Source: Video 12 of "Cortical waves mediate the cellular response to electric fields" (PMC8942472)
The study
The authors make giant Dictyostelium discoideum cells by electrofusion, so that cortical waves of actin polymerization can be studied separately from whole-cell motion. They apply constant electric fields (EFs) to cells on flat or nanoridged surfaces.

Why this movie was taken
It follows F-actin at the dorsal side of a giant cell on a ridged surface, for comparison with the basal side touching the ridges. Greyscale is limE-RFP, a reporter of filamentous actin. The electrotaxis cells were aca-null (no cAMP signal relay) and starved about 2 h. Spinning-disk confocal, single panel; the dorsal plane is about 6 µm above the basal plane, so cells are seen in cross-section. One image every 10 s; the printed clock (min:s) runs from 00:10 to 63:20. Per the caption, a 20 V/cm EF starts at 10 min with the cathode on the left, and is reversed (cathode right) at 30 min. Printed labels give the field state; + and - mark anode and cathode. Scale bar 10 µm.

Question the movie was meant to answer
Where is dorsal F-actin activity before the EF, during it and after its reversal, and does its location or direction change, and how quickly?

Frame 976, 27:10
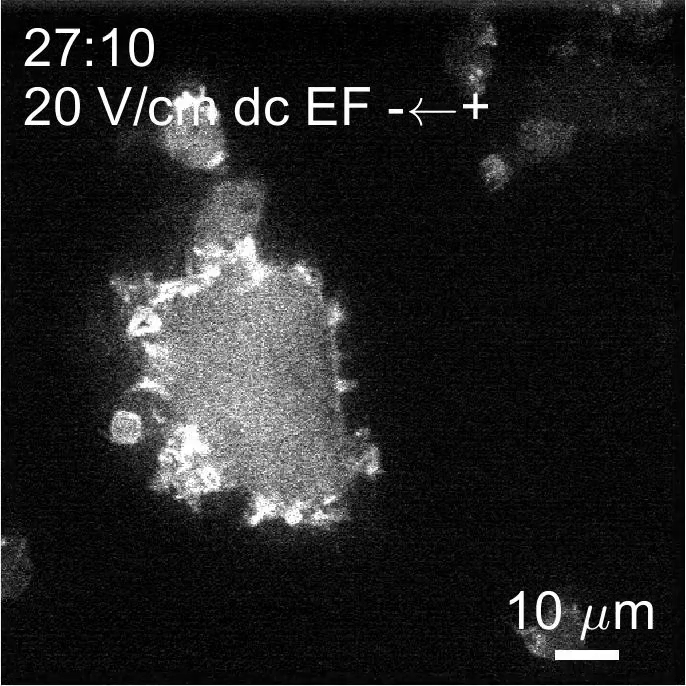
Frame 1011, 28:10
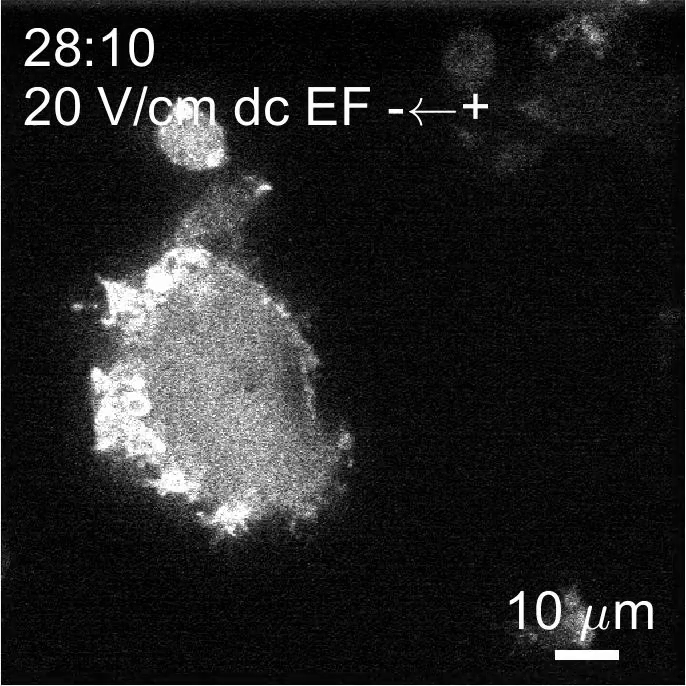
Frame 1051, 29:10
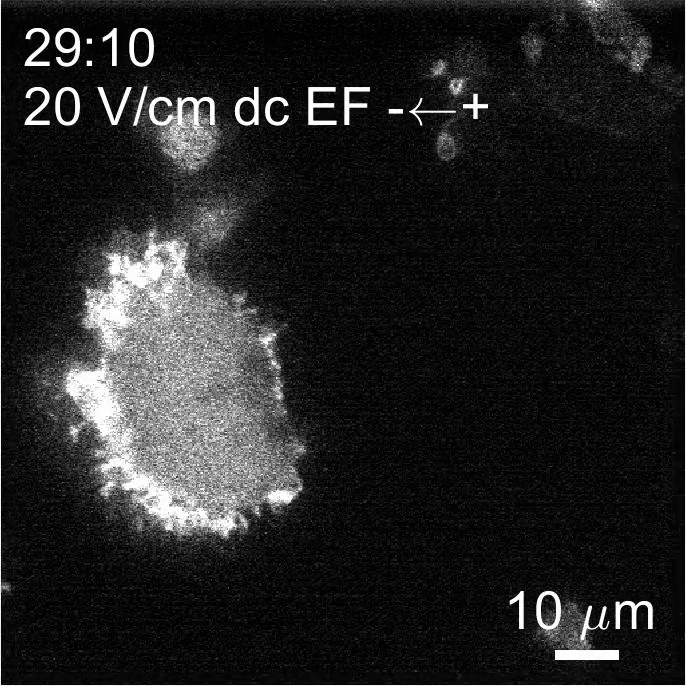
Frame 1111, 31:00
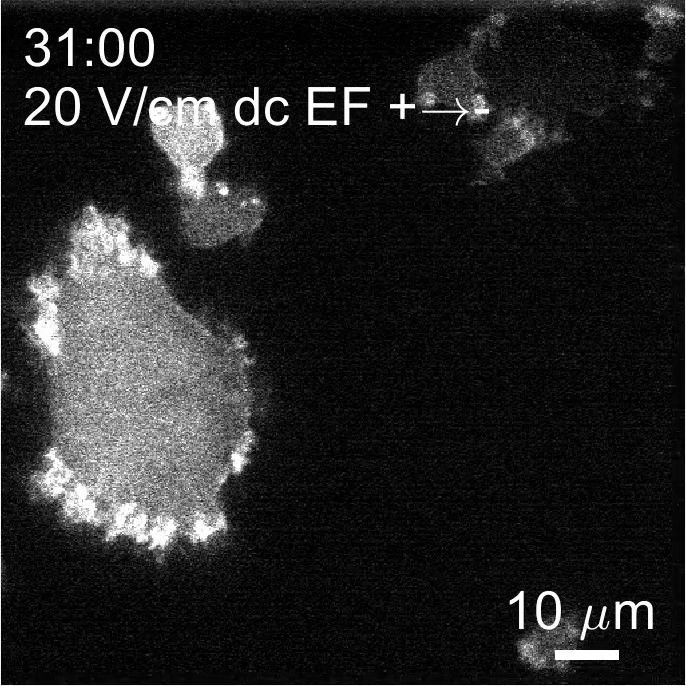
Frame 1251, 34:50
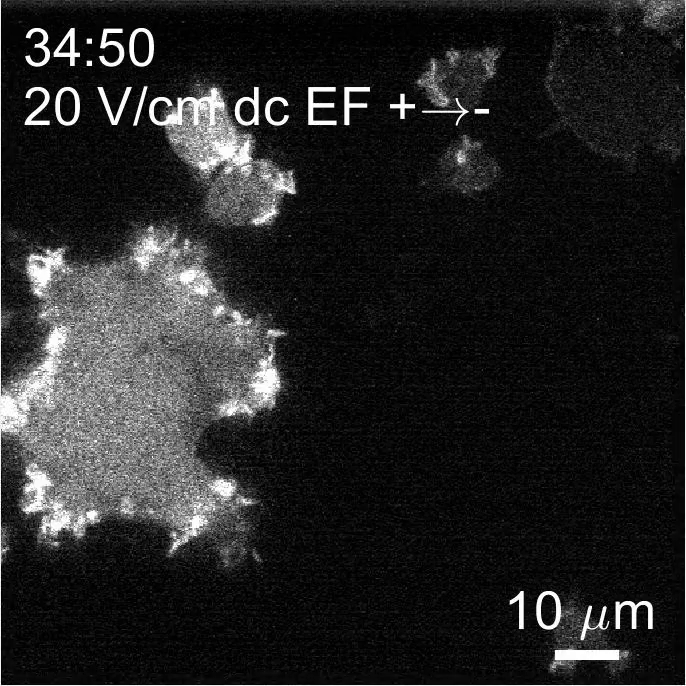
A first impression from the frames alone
A second large cell turns toward the new cathode while the main giant cell is still bipolar. Seen: a dim, thin-rimmed cell, clearly larger than the small amoebae, comes into view before reversal. At 32:30 it lies well inside the view; by 34:50 its trailing edge has shifted roughly 10 µm (by eye) toward the new cathode, and it has nearly left the view by 38:00. The main cell is still firing on both sides at 34:50 and advances clearly only after about 39:50. The earlier notes did not use this cell. Inference: reversal delay may depend on cell size, adhesion or prior polarity rather than being a fixed property of giant cells. The second cell also moves with few strong dorsal limE-RFP patches, although its reporter is dim. It is partly outside the view, and its earlier direction is uncertain.

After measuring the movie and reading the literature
Smaller fused cell reverses sooner than its neighbour
In one field of view, a dim fused amoeba about a quarter the size of the main giant cell turned back within about two to four minutes of the electric field being flipped, while the giant cell began a weak response within about a minute of it but took over eight minutes to really move; one pair cannot show why.

The dim object is a real second fused cell. With contrast raised it has one continuous rim and about 360-470 µm² of dorsal cross-section, against about 1600 for the main giant and 56-81 for one single amoeba. The simultaneous basal movie, Video 9, shows the same cell on the same path, so neither focal drift nor a cluster of small cells explains it.

The untested part comes first: this is one pair of cells in one experiment, followed for about 7.5 min, so no cause can be assigned.

The reader could not tell its earlier direction. It was crawling toward the old cathode and continued for about 100 s after the label flipped at 30:00: its right edge fell from 674 px at 29:10 to 610 at 31:40. It then advanced at about 4 µm/min, with its freed rear moving at about 7 µm/min by 34:10-36:10, and was nearly out of view by 37:40.

The contrast with the giant needs qualifying. By its foremost points, the giant's new-cathode side turned at 31:10; by the median edge, the measure used on the small cell, at about 32:40, a minute later than the small cell. F-actin on that side rose within about a minute of the flip. So onset differs by about a minute or less, in a direction that depends on the measure. Completion clearly differs: the giant crept until about 38:30 and its left side was not clearly released until about 45-48 min. The source paper already describes this in giants: new front about 4 min, old front about 7 min.

Does size explain it? Two other comparisons give no support. In Video 6 the smaller cell's centroid shifts early, earlier than its large neighbour, which favours size, but then falls back while the large cell keeps going; touching amoebae corrupt its outline. In Video 10 a small cell on a flat surface drifts to the old cathode for over 6 min, which counts against, though its track is patchy. Here, two bright amoebae press on the second cell's old front through its turn, so contact is as good an explanation as size. Single Dictyostelium shift F-actin in 4.3 min, weakly polarised ones by swapping front and rear, so the second cell's speed is ordinary.

The claim of few dorsal actin patches is untestable: interior noise matches much of its rim signal.

Verdict: motion confirmed, prior direction supplied; the size, adhesion or polarity inference stays open. A fair test needs many isolated fused cells of different size on ridges, fully in view, scored separately for new-front onset and old-front release.

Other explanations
Overlapping, so they do not add to 100%.
1. Size sets the delay: for, 1 of 1 ridge pair here with 1/4 of the area. Video 6 (area ratio about 0.2-0.4) is mixed: its smaller cell's centroid goes 117 (35.1 min) to 152 (42.1), earlier than the large cell's minimum at about 40-41 min (67), which is FOR; but it falls back to 131-139 from 45 min while the large cell goes on to 129 at 54.1, which is AGAINST sustained faster reversal; segmentation there is unreliable. Against: Video 10's roughly 160-260 µm² cell goes from x=625 (31.2 min) to 567 (36.6) toward the old cathode (flat surface; one inconsistent segment at 33.9, track lost after 36.6). About 25%.
2. Contact: two bright amoebae press on the small cell's old-cathode side from about 30:10 to 34:00 and could stop its old front. Untested; about 35%.
3. Prior polarity, field exposure or adhesion: rounded outline fits front-rear swapping by weakly polarised cells. Untested; about 30%.
4. Already moving to the new cathode before the flip: refuted.
5. Focal drift or cluster of small cells: refuted by Video 9 and the continuous rim. The basal image later dims, so basal footprint was not used for size.
6. Coincident spontaneous turn: cannot be excluded with n=1; about 10%.

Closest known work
PMC7500600 (opened) is the nearest: limE in single Dictyostelium after reversal; F-actin shifts in 4.3 min, weakly polarised cells swap front and rear, longer exposure slows reversal. Differs: single cells, 10 V/cm applied (7 V/cm at the cells), no ridges. PMC8942472 (opened; source): giants on ridges, same reversal, early new front and late old front; differs in making no comparison of fused cells of different size. PMC12824319 (opened by keyword): giants made by cytokinesis block; no electric-field work in the passages found. PMC6679393, PMC8201722 (not opened; abstracts only). Left as new: one side-by-side anecdote of two fused cells of different size. Six searches returned no size-versus-reversal-delay test.

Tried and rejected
Rim-patch enrichment of the second cell: broad mask gave p95 1.9-3.7x core, contaminated by touching amoebae and noise; free side only with interior noise as control is uninterpretable. My earlier statement that the giant's edge turned 'no later' than the small cell's held only for the 98th-percentile measure, and is withdrawn in favour of 'within about 1 min'. My earlier statement that Video 6 shows no faster turning is narrowed to 'ambiguous'. Second-cell centroid before 34 min rejected (left side masked, box cut at x=480). Main-cell centroid after about 35 min rejected as a whole-cell measure (cell partly out of view). First kymograph failed on memory, repeated in a check.

